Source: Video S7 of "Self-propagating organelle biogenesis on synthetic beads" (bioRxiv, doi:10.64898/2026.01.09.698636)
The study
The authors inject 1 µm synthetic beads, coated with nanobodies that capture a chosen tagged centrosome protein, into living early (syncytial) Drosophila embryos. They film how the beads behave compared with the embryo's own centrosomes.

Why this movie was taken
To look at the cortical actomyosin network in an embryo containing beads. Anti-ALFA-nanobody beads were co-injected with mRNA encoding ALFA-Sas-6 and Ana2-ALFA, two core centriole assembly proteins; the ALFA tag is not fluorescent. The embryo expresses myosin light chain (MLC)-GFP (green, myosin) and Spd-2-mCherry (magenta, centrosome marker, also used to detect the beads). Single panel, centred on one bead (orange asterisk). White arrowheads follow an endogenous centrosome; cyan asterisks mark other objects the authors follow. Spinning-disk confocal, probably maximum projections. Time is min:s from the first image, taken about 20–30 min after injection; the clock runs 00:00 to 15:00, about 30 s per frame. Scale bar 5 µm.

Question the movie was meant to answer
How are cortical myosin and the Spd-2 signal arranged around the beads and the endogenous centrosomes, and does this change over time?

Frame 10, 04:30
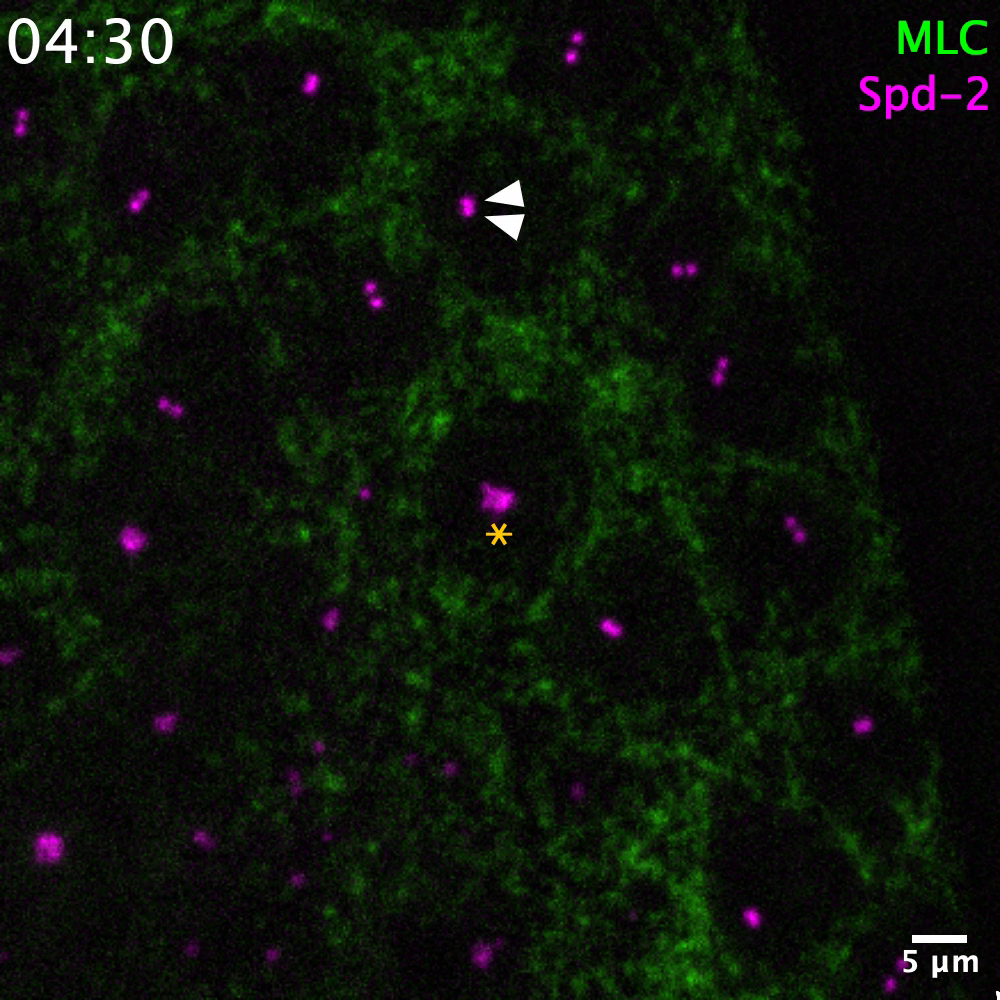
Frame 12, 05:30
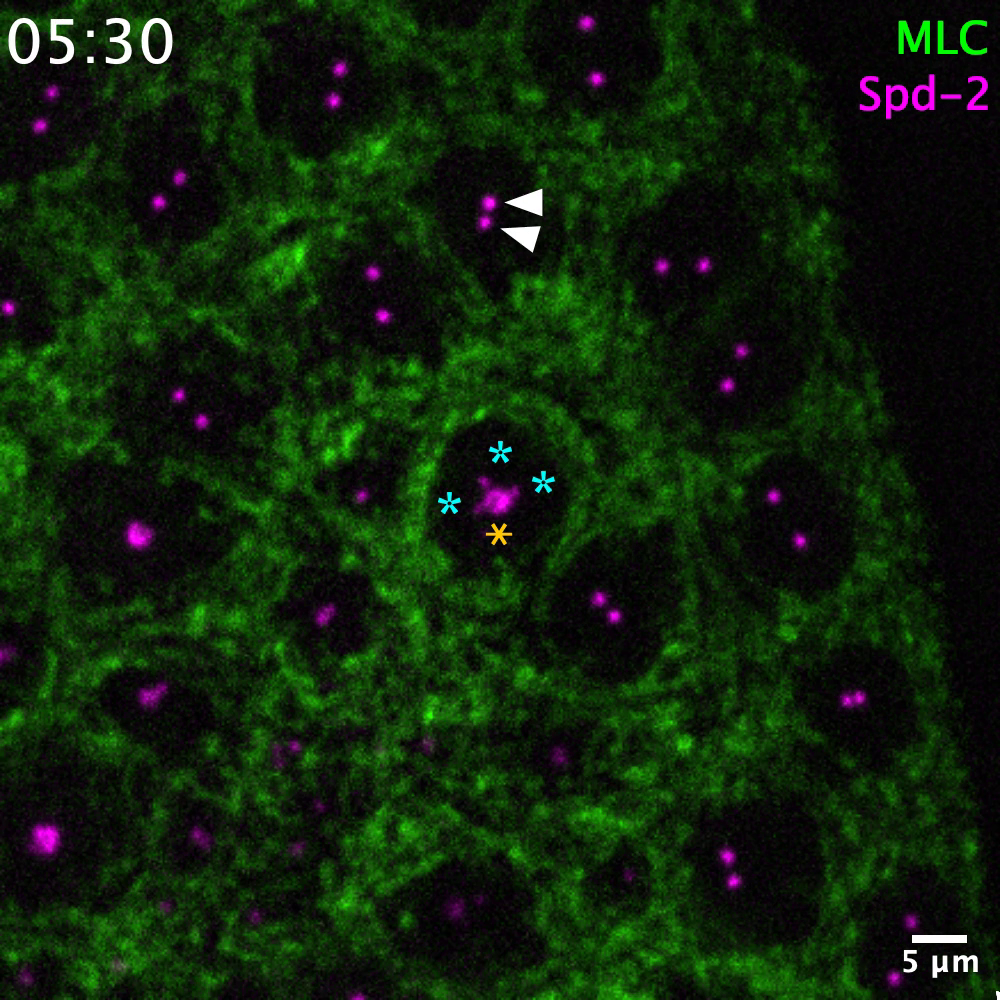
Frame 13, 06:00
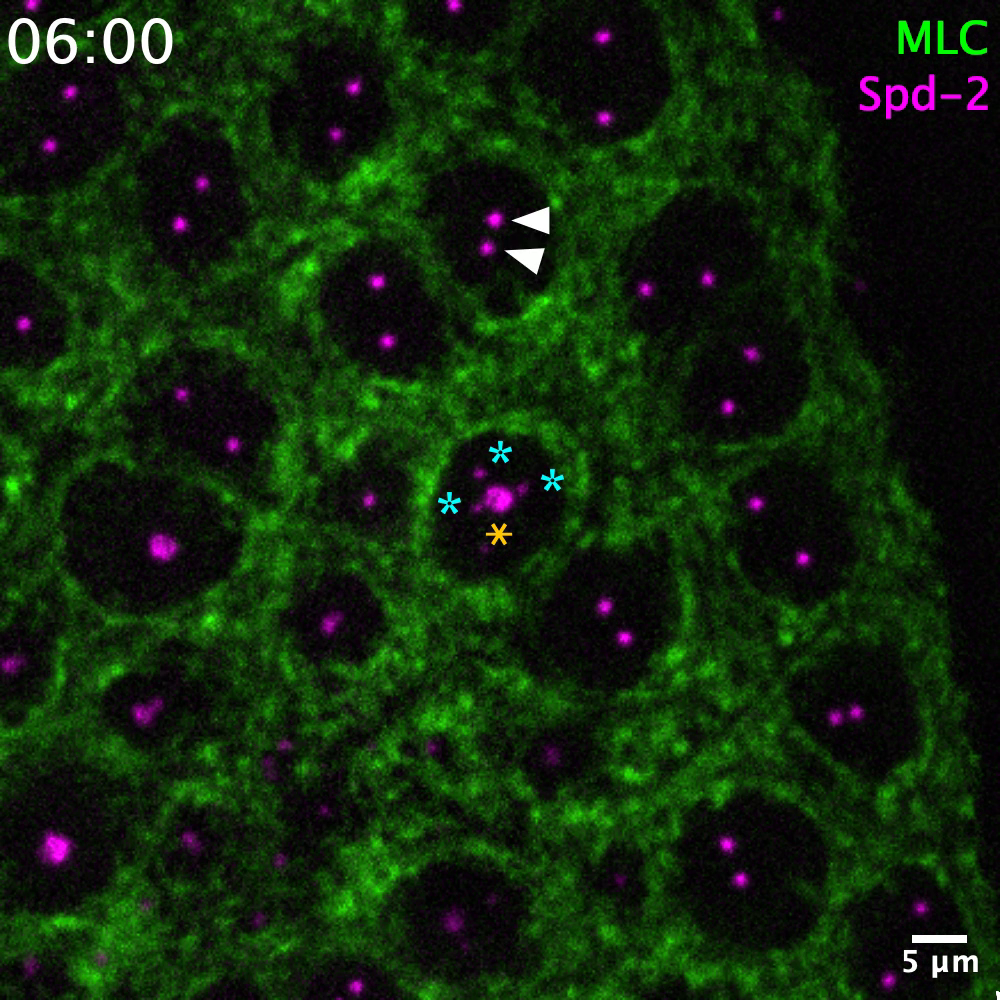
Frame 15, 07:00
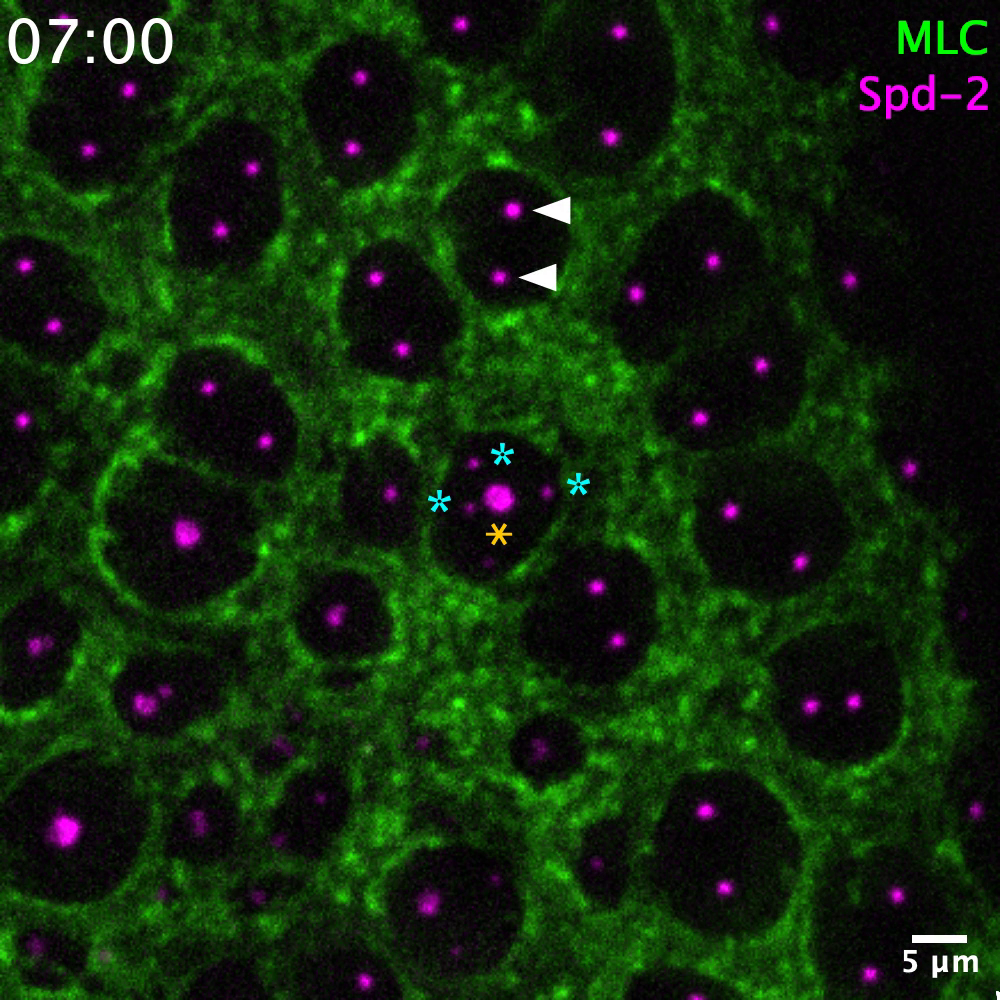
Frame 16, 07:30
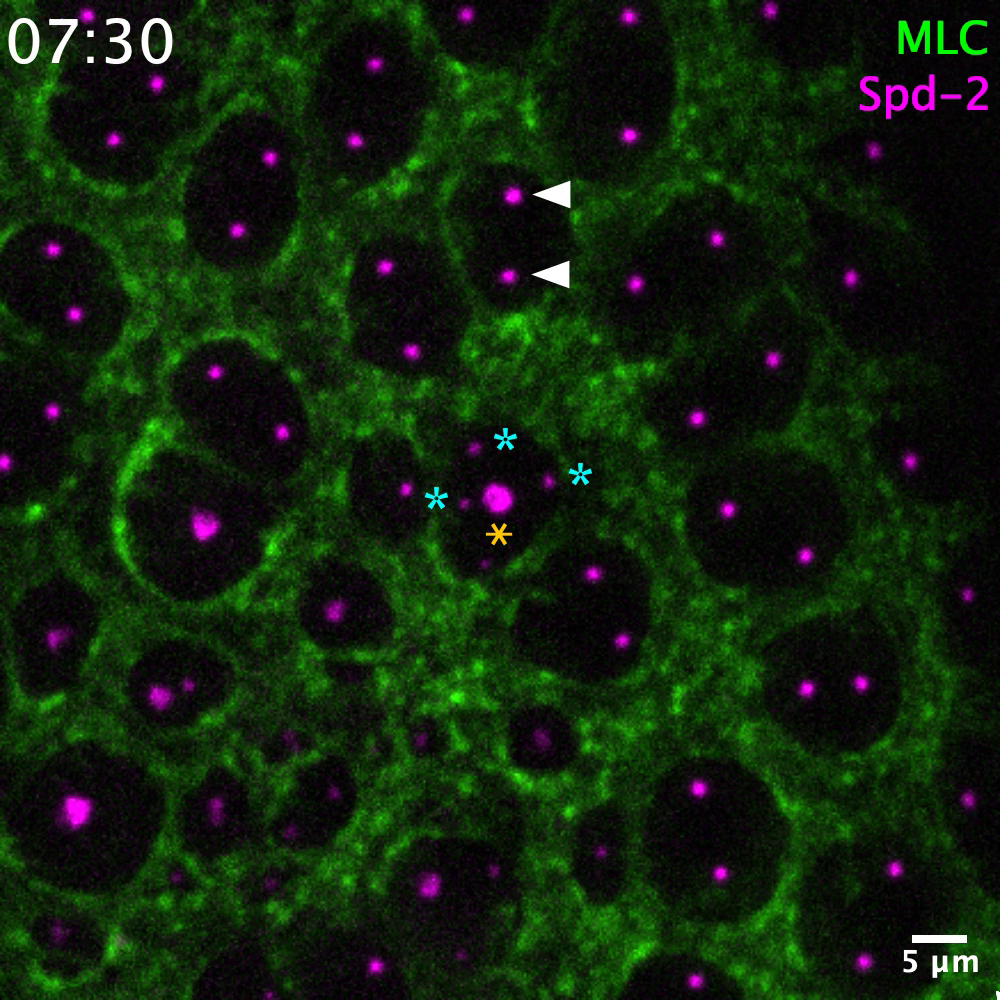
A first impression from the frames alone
A bead sheds several single Spd-2 bodies, each of which splits in two one cell cycle later. Seen: the bead's Spd-2 becomes lobed at about 04:00–04:30, as endogenous centrosomes split. It gives off three marked foci by 07:00. Each stays single through the next mitosis, elongates by 13:30–14:00, resolves into two at 14:30 and opens to about 2 µm by 15:00. Established: an engaged centriole pair splits on mitotic exit. Inference: the bead seeds several new centrioles at once, which detach, mature, duplicate once and disengage, becoming self-propagating centrosomes. A scaffold fragment would not be expected to split once, in all three cases, at the right cycle stage.

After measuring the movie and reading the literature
Bead sheds new centrosome-like bodies that then duplicate
A plastic bead loaded with two centriole-building proteins released four small centrosome-like bodies as a fly embryo left one mitosis, and three of the four split into pairs after the next mitosis, which is what the source paper itself reports.

What cannot be tested here comes first: this movie labels only Spd-2, so it cannot show that the released bodies contain centrioles, and it films only one later division. Those parts rest on the paper.

What is seen is real. As the embryo leaves its first mitosis, Spd-2 on the one followed bead becomes lobed (frames 9-11), forms foci on short stalks (frames 12-13), and three marked foci stand free by 07:00. A dim fourth, missed by the first reader, lies below the bead. All four start dimmer than the median spot and gain Spd-2 relative to it up to 12:00.

At the next mitotic exit three of the four divide. Fitted separations are about 0.75 um at 13:30, 0.95 at 14:00, 1.25 at 14:30 and 1.8-2.1 at 15:00. Endogenous centrosomes reach 0.78 um at 13:00 and 1.03 um at 13:30, so the three are about one frame (30 s) late. Their halves are less equal: ratio 0.50-0.74 against an endogenous median of 0.92.

In S4, two of three followed particles split, with Sas-6/Ana2-GFP in both halves, and the dim one did not. In S6 beads release particles; I did not track their splitting. No release was seen from Plk4 beads in S1 or under Plk4 RNAi in S15, where beads still hold microtubules. I viewed most but not all frames of these controls, and S15 has a few faint microtubule specks near one bead.

The reader's mechanism, that the bead seeds centriole-like bodies which detach, mature and duplicate, is therefore supported for the three that split, not for every body. The main rival is PCM fragments: Sas-6/Ana2 beads do carry flaring PCM. Against it, Spd-2 beads release no such bodies, release needs Plk4, and particles carry centriole markers. The fourth body could still be such a fragment.

Nothing here is new relative to the source. The S7 legend gives four bodies, three duplicating; Figure 3D prints the frames and 3C shows four rounds in another movie. Earlier work in fly eggs made centriole-like bodies de novo without beads and Plk4-independent Sas-6/Ana2 particles.

One small remainder: the fourth body has a weak shoulder 0.71-0.85 um away in frames 28-31. Only 2 of 158 single spots look like this earlier, but 9 of 96 do in frames 29-31, so an unseparated partner is possible, not shown; about 12%.

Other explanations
1. PCM scaffold fragments torn off the bead (about 4%). For: only Spd-2 is seen, foci leave on stalks, and Sas-6/Ana2 beads do carry Cnn and TACC flares that throw off fragments in a still (Fig 2D). Against: 3 of 4 split once in phase with endogenous centrosomes; Spd-2 beads hold microtubules but release no CLiPs (at least 50 beads, at least 5 embryos, Fig S8); Plk4 RNAi removes release but not microtubules. This rival may hold for the fourth body, which I cannot exclude.
2. Passing endogenous centrosomes (about 1%). For: they do come close, and in S1 a microtubule spot sits beside the Plk4 bead at 08:00-09:30. Against: the foci trace back to lobes on the bead and start dim.
3. Focus or overlap artefact (below 1%). Against: 3 of 3 separations rise steadily over four frames to about 2 um.
4. Non-centriolar Sas-6/Ana2 particles (about 1%). For: same proteins, recruit PCM. Against: their assembly in eggs does not require Plk4.

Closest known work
Nearest: source preprint 10.64898/2026.01.09.698636 (opened): same movie, same observation, same interpretation, with controls. Left as new: only my timing, inequality and shoulder measurements on one bead.
PMC1885955, Peel 2007 (opened): overexpressed DSas-6, DSas-4 or Sak forms centriole-like structures de novo in unfertilised fly eggs; no bead, no release from a surface.
PMC7328145, 2020 (opened): Sas-6/Ana2 particles recruit PCM, are not centrioles, form without Plk4.
PMC4046630, Asterless licensing (abstract only): a daughter must mature before first duplicating, which fits the one-cycle delay.
PMC9014216, de novo centriole review (abstract only).

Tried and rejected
Endogenous pair statistics after frame 28: halves become separate peaks. W in frame 31 first tracked on one half, refitted at the pair centre. Bead intensity: saturated. Unequal daughters as novelty: already in Fig S3. Shoulder on the fourth body as novelty: lowered after the null test, 9 of 96 in frames 29-31.

